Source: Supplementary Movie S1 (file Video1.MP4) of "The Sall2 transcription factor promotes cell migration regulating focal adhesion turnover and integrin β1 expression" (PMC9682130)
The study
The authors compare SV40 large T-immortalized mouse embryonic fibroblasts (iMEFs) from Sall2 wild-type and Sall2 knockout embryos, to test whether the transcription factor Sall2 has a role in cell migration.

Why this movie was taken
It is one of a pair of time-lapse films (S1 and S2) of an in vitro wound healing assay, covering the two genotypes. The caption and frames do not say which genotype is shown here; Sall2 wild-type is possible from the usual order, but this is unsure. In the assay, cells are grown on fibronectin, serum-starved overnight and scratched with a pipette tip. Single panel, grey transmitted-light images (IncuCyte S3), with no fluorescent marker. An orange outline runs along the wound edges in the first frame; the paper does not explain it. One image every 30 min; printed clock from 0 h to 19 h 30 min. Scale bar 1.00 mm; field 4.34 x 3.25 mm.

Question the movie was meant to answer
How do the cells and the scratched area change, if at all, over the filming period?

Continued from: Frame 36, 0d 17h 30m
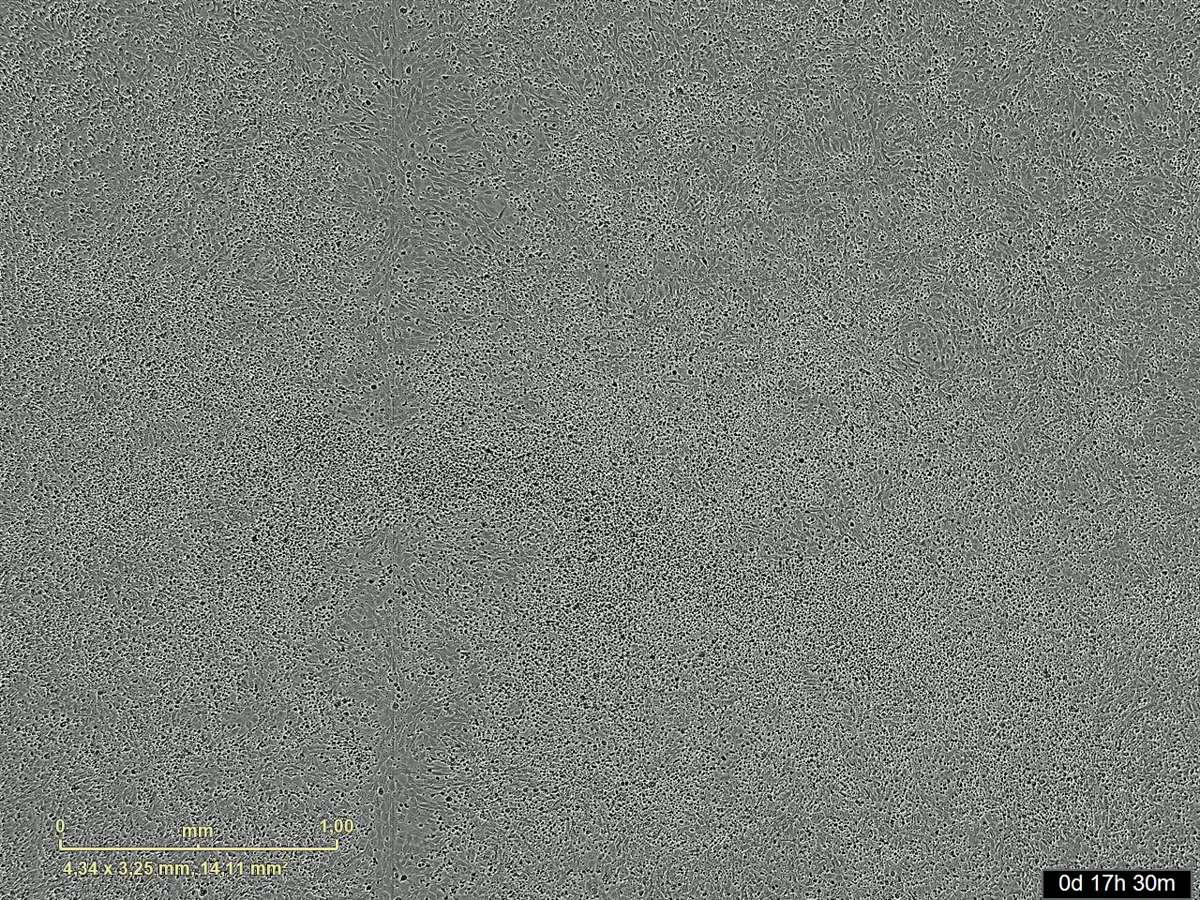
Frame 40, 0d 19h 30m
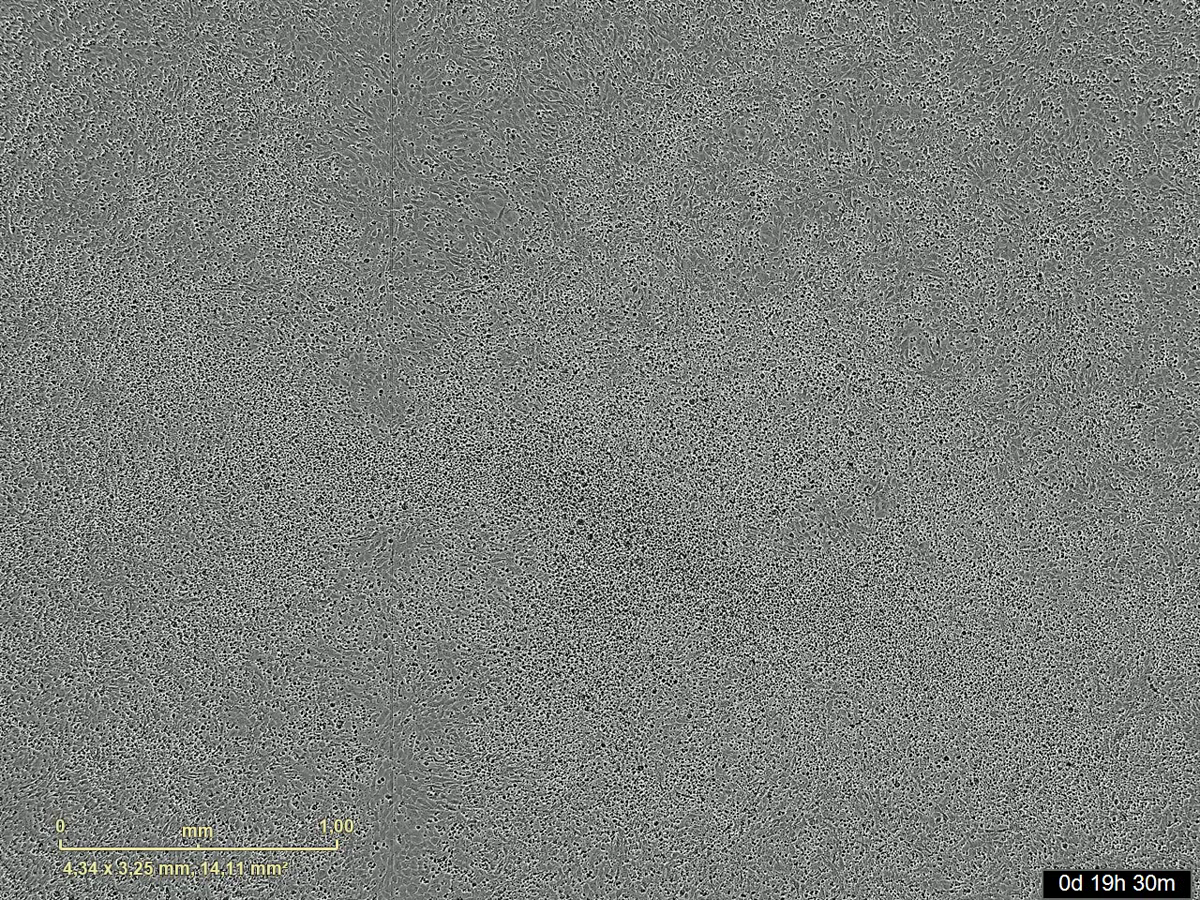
The fibroblasts end the film covering the wound without having rebuilt the original density: flatter, more widely spaced cells still mark the upper and lower former gap at 19 h 30 min, much as at 17 h 30 min. Cells there have lost a little more of their shared direction, so the sheet is still relaxing from migration even though coverage no longer changes. This plateau supports migration into free space as the main driver of closure, with little to draw cells inward once opposing fronts met; limited division in low serum probably contributes, but was not measured. The midline also persists, as a groove in the substrate would.

The darkest clumps, which straddled the midline at 17 h 30 min, now lie mostly right of it, while flat patches beside the midline stay in place. This again suggests loose cells shifting over an attached layer.

Overall, invasion began slowly, accelerated after about 3 h and closed the last clear opening by about 12 h. Any Sall2 effect requires comparison with the paired film and replicate wells.

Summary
Immortalized fibroblasts closed this wound by crawling as loosely coupled individuals, not as a sealed sheet. In other fibroblasts, Rac-driven protrusion, integrin grip on fibronectin and myosin contraction contribute to such movement; none was imaged here. At 0 h the scratch was about 0.43 mm wide and almost cell-free. By 2 h 30 min its edges were scalloped and the typical gap was about 0.37 mm. Invasion accelerated after about 3 h, about equally from both margins, with separate spread cells deep in the gap at 5 h and cells from opposite sides meeting by about 7 h 30 min. Deep concave bays lagged: the rim of the upper bay barely advanced until about 8 h while cells came in from its flanks. At 10 h this bay and a smaller lower hole remained; the last opening closed by about 12 h. Cells in the former gap then became shorter, more polygonal and less aligned, but stayed flatter and sparser than their neighbours through 19 h 30 min. Loss of free edge and limited division probably explain this plateau. Meanwhile, rounded bodies became abundant over much of the layer.

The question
The fibroblasts moved in from both margins and covered the scratch, so the movie clearly answers how the wounded area changed. Open area fell by more than half by 5 h, to about an eighth by 7 h 30 min and to about 1% by 10 h. Each margin advanced near 12 µm per hour at first and near 33 µm per hour between 3 h and 5 h. Much of the wound was bridged by about 8 h, an average near 27 µm per hour; the last bay alone would give only about 18. The mechanism is only partly answered: spread, invading cells favour migration, but division was not measured. The outline is unreliable for closure from 2 h 30 min. The paired film closes on a similar schedule, but one field of each and an unstated genotype cannot show whether Sall2 matters.

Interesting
1. Rounded bodies multiply from about 5 h to 15 h, then level off, while their darkest clumps shift. The dense field spreads in branches from just right of mid-wound, beside where loose cells settled after the field jumped between 1 h 30 min and 2 h; the paired film shows the same jump and a weaker field in a similar place. Loose, perhaps dying, cells gathered by fluid motion would explain this. I am confident of the increase, unsure of its cause. Annexin V, propidium iodide and phospho-histone H3 staining, plus a gentle wash, would separate death, division and loose cells.

2. Midline cells align with a thin line present from 0 h to the end. The paired film has a similar line that tilts with its scratch, so the tip probably made it. A groove could guide cells and bias closure measurements. Alignment is moderately certain; the groove is a guess. Profile the surface, and compare with a removable-insert gap.

3. Cell-free pockets far behind the margins enlarge by 2 h to 2 h 30 min, then mostly close by 7 h 30 min. The layer may contract and then respread, so migration may not be limited to the wound edge. I am moderately sure of the sequence. Track labelled nuclei in scratched and unscratched wells, with and without a myosin inhibitor.

